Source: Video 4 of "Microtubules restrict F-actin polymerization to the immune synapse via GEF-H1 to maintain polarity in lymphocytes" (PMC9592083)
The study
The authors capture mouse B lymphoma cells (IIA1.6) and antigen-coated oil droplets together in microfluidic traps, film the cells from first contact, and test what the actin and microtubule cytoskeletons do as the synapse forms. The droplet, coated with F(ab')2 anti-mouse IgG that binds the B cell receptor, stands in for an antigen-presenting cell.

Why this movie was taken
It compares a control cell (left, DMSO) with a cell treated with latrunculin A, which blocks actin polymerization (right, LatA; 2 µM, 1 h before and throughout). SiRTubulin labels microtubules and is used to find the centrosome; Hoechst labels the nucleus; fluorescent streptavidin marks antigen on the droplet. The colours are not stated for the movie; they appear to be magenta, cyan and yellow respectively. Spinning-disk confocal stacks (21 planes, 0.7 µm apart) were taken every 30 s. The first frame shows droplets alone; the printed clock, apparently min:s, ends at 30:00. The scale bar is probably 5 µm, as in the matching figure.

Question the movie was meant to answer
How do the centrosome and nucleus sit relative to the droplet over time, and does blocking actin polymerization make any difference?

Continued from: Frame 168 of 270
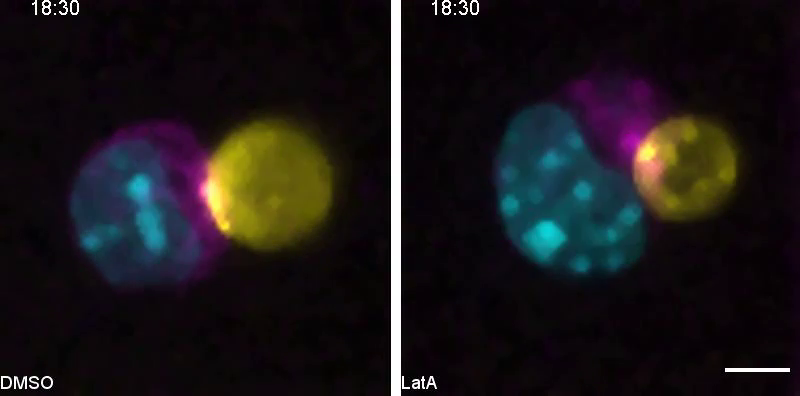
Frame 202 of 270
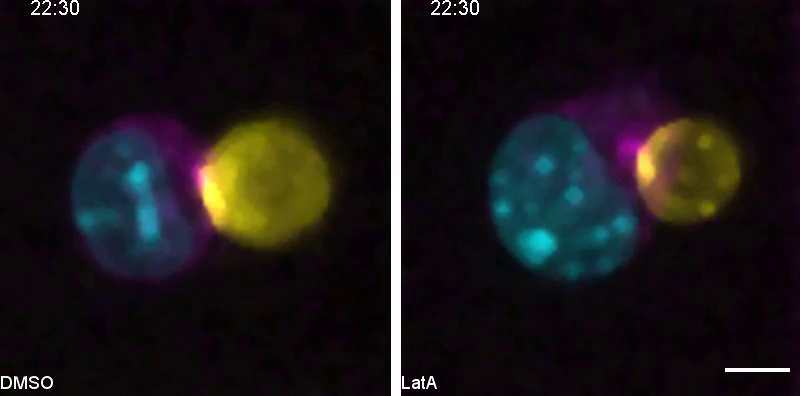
The LatA B cell rocks its nucleus through a reversible tilt while keeping its centrosome near the antigen, so its polarity is elastic, not fixed. Between 19:30 and 20:30 the bilobed nucleus rounds up and a second large chromocentre appears beside the main one. The SiRTubulin focus recoils from about 0.5 to 1.5 µm from the droplet. By 22:30 the earlier chromocentre pattern and indented outline largely return, the focus is within 1 µm, and microtubule-rich cytoplasm reappears along the lower contact. The paired recoil and recovery suggests coupling between nucleus and tethered centrosome, or slight whole-cell rolling, with actin polymerization blocked.

The control centrosome stays docked, while its nucleus flattens toward the synapse and barely turns, a steadier layout in this pair.

Streptavidin stays bright at the LatA contact while spots elsewhere on that droplet shift. Simple droplet rotation explains this poorly, so receptors may be holding antigen there. The control's rim broadens into a patch again, so its antigen pattern still fluctuates.

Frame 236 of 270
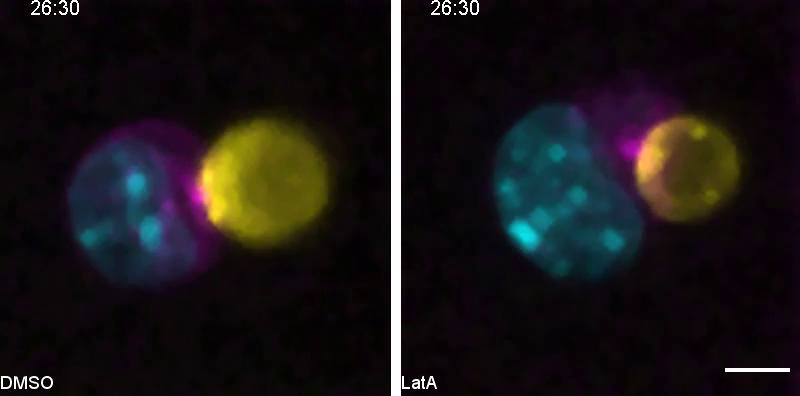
Both B cells are maintaining polarity, with their centrosomes tethered within about 1 µm of the antigen. In the control, the SiRTubulin focus stays at the contact but slides more than 1 µm along it by 26:30, while the nuclear centre shifts somewhat less the same way. That suggests docking limits distance from the synapse without fixing one point on it, or that the cell rolls slightly. From 24:30 the chromocentre bar resolves into two spots, probably a slight nuclear tilt, and microtubule-rich cytoplasm still separates the nucleus from the droplet.

The LatA centrosome shows no large recoil. Its nucleus keeps facing the synapse with its indented side, but a lobe still approaches the lower contact. A companion chromocentre appears at 25:00, fades at 25:30 and returns at 26:30, consistent with renewed small rocking.

The control's antigen patch looks fainter and the LatA contact spot spreads into a broader band, but both whole droplets have been dimming, probably by bleaching. Relative to the far side, the brightest part of each contact stays about 2.7 to 2.9 times as bright, above the 1.8 to 1.9 of the bare droplets. Antigen therefore remains enriched at both contacts, which supports receptors holding it there, even as its pattern shifts.

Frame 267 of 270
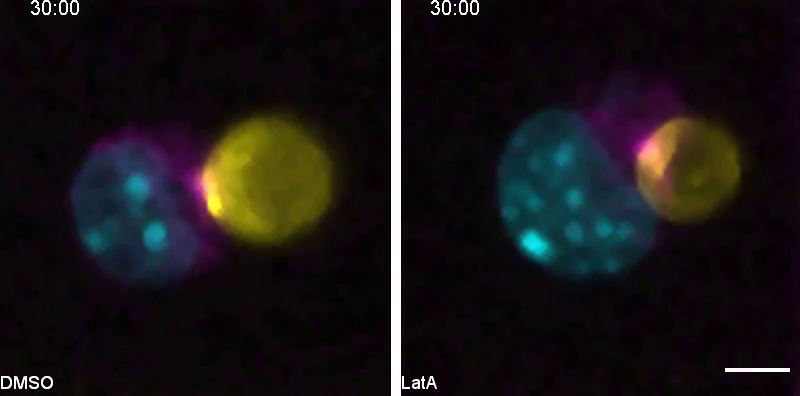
Both B cells finish half an hour of contact with their centrosomes still docked, so in this pair neither reaching nor keeping polarity required normal actin polymerization. The LatA cell got there first, but one pair cannot show that the drug speeds docking. Each SiRTubulin focus stays within about 0.6 µm of the antigen and lies at or near the droplet edge at 30:00, consistent with sustained microtubule tethering.

Nuclear clearance remains the less secure part. The control nucleus keeps its chromocentre pattern behind a strip of microtubule-rich cytoplasm. The LatA nucleus keeps its main chromocentre in place, but its lower lobe reaches the droplet again and the chromocentre there resolves into smaller spots, suggesting local tilt or reshaping.

Streptavidin stays concentrated beside both centrosomes. The LatA patch persists from 27:00 while spots elsewhere come and go, and the control band sharpens to a compact spot by 30:00. At both contacts the brightest part is now about three times as bright as the far side of the droplet, well above the initial crescent. The LatA patch is streptavidin itself rather than overlapping SiRTubulin, so receptors are probably holding antigen in both cells, though uptake is not shown.

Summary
A B cell that binds antigen through its receptors can build an immune synapse and bring its centrosome there, orienting microtubule-based vesicle traffic toward the contact. At 00:00 both cells touched antigen with the centrosome behind the nucleus, about 7 µm from the droplet. The LatA cell rotated the centrosome beside its nucleus by 01:30, and by 02:00 the SiRTubulin focus was about 2.5 µm from the antigen. The control turned slowly from about 03:30, nucleus and centrosome together, then advanced from 3.5 to 1.5 µm between 05:30 and 06:00 as its centrosome outpaced its nucleus. It settled within about 0.8 µm by 08:30 and 0.5 µm by 10:00. Both cells then held polarity to 30:00, although the LatA centrosome recoiled to about 1.3–1.8 µm more than once. Microtubule pulling, probably by dynein as in T cells [PMC6608937], fits these movements, but whole-cell rolling could contribute. The nuclei turned, slid and reshaped. Streptavidin dimmed over both droplets, probably by bleaching, but much less at the contacts: the brightest part of each contact rose from 1.8–1.9 times the far side on the bare droplet to about 3 times. Its pattern fluctuated, but receptor-driven antigen gathering is likely in both cells.

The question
In both cells the centrosome travels from behind the nucleus to the antigen and stays there, while the nucleus ends behind or beside it. Blocking actin polymerization did not prevent this: compare 01:30, 06:00, 13:30 and 30:00 (frames 22, 60, 125, 267). The LatA cell approached sooner, but its centrosome wavered more and a nuclear lobe repeatedly returned to the droplet, including at 30:00. The movie answers the positional question clearly for this pair, but the effect of the drug only partly. Cells and droplets differ in size and shape, actin is not shown, and one cell per condition cannot tell whether the differences come from the drug. In other work on this cell line, actin drugs impaired the turning of centrosome and nuclear groove to antigen [PMC8863768], but there they were added 10 min after activation.

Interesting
1. The LatA centrosome jumped about 5 µm between 01:30 and 02:00. Actin may normally resist such turning, since actin at the centrosome helps tether it to the nucleus in resting B cells [PMC4802043], or the cell may simply have rolled. The chromocentres change too much in this step to tell. I am confident of the movement, not its cause. Faster imaging with a membrane marker, dynein inhibition and many cells would help.

2. The LatA centrosome recoiled and returned (for example 15:30–17:30 and 20:30–22:30), while the control nucleus sometimes turned with its docked centrosome (11:00–11:30) and sometimes slid past it (12:00–13:30). This suggests an elastic tether and loose nuclear coupling, with moderate confidence. Laser cutting of microtubules at the contact, or disrupting LINC complexes, which link nucleus to cytoskeleton, could test it.

3. The LatA nucleus was bean-shaped, indented toward the centrosome, at 13:30 and 30:00. This may be the nuclear groove where the centrosome sits, which turns to the synapse in this cell line [PMC8863768]; the nucleus was already slightly indented at 00:00. Microtubules may also press on it. Confidence is low. Full 3D nuclear outlines, a lamin label and acute microtubule depolymerization, with and without LatA, could separate these.

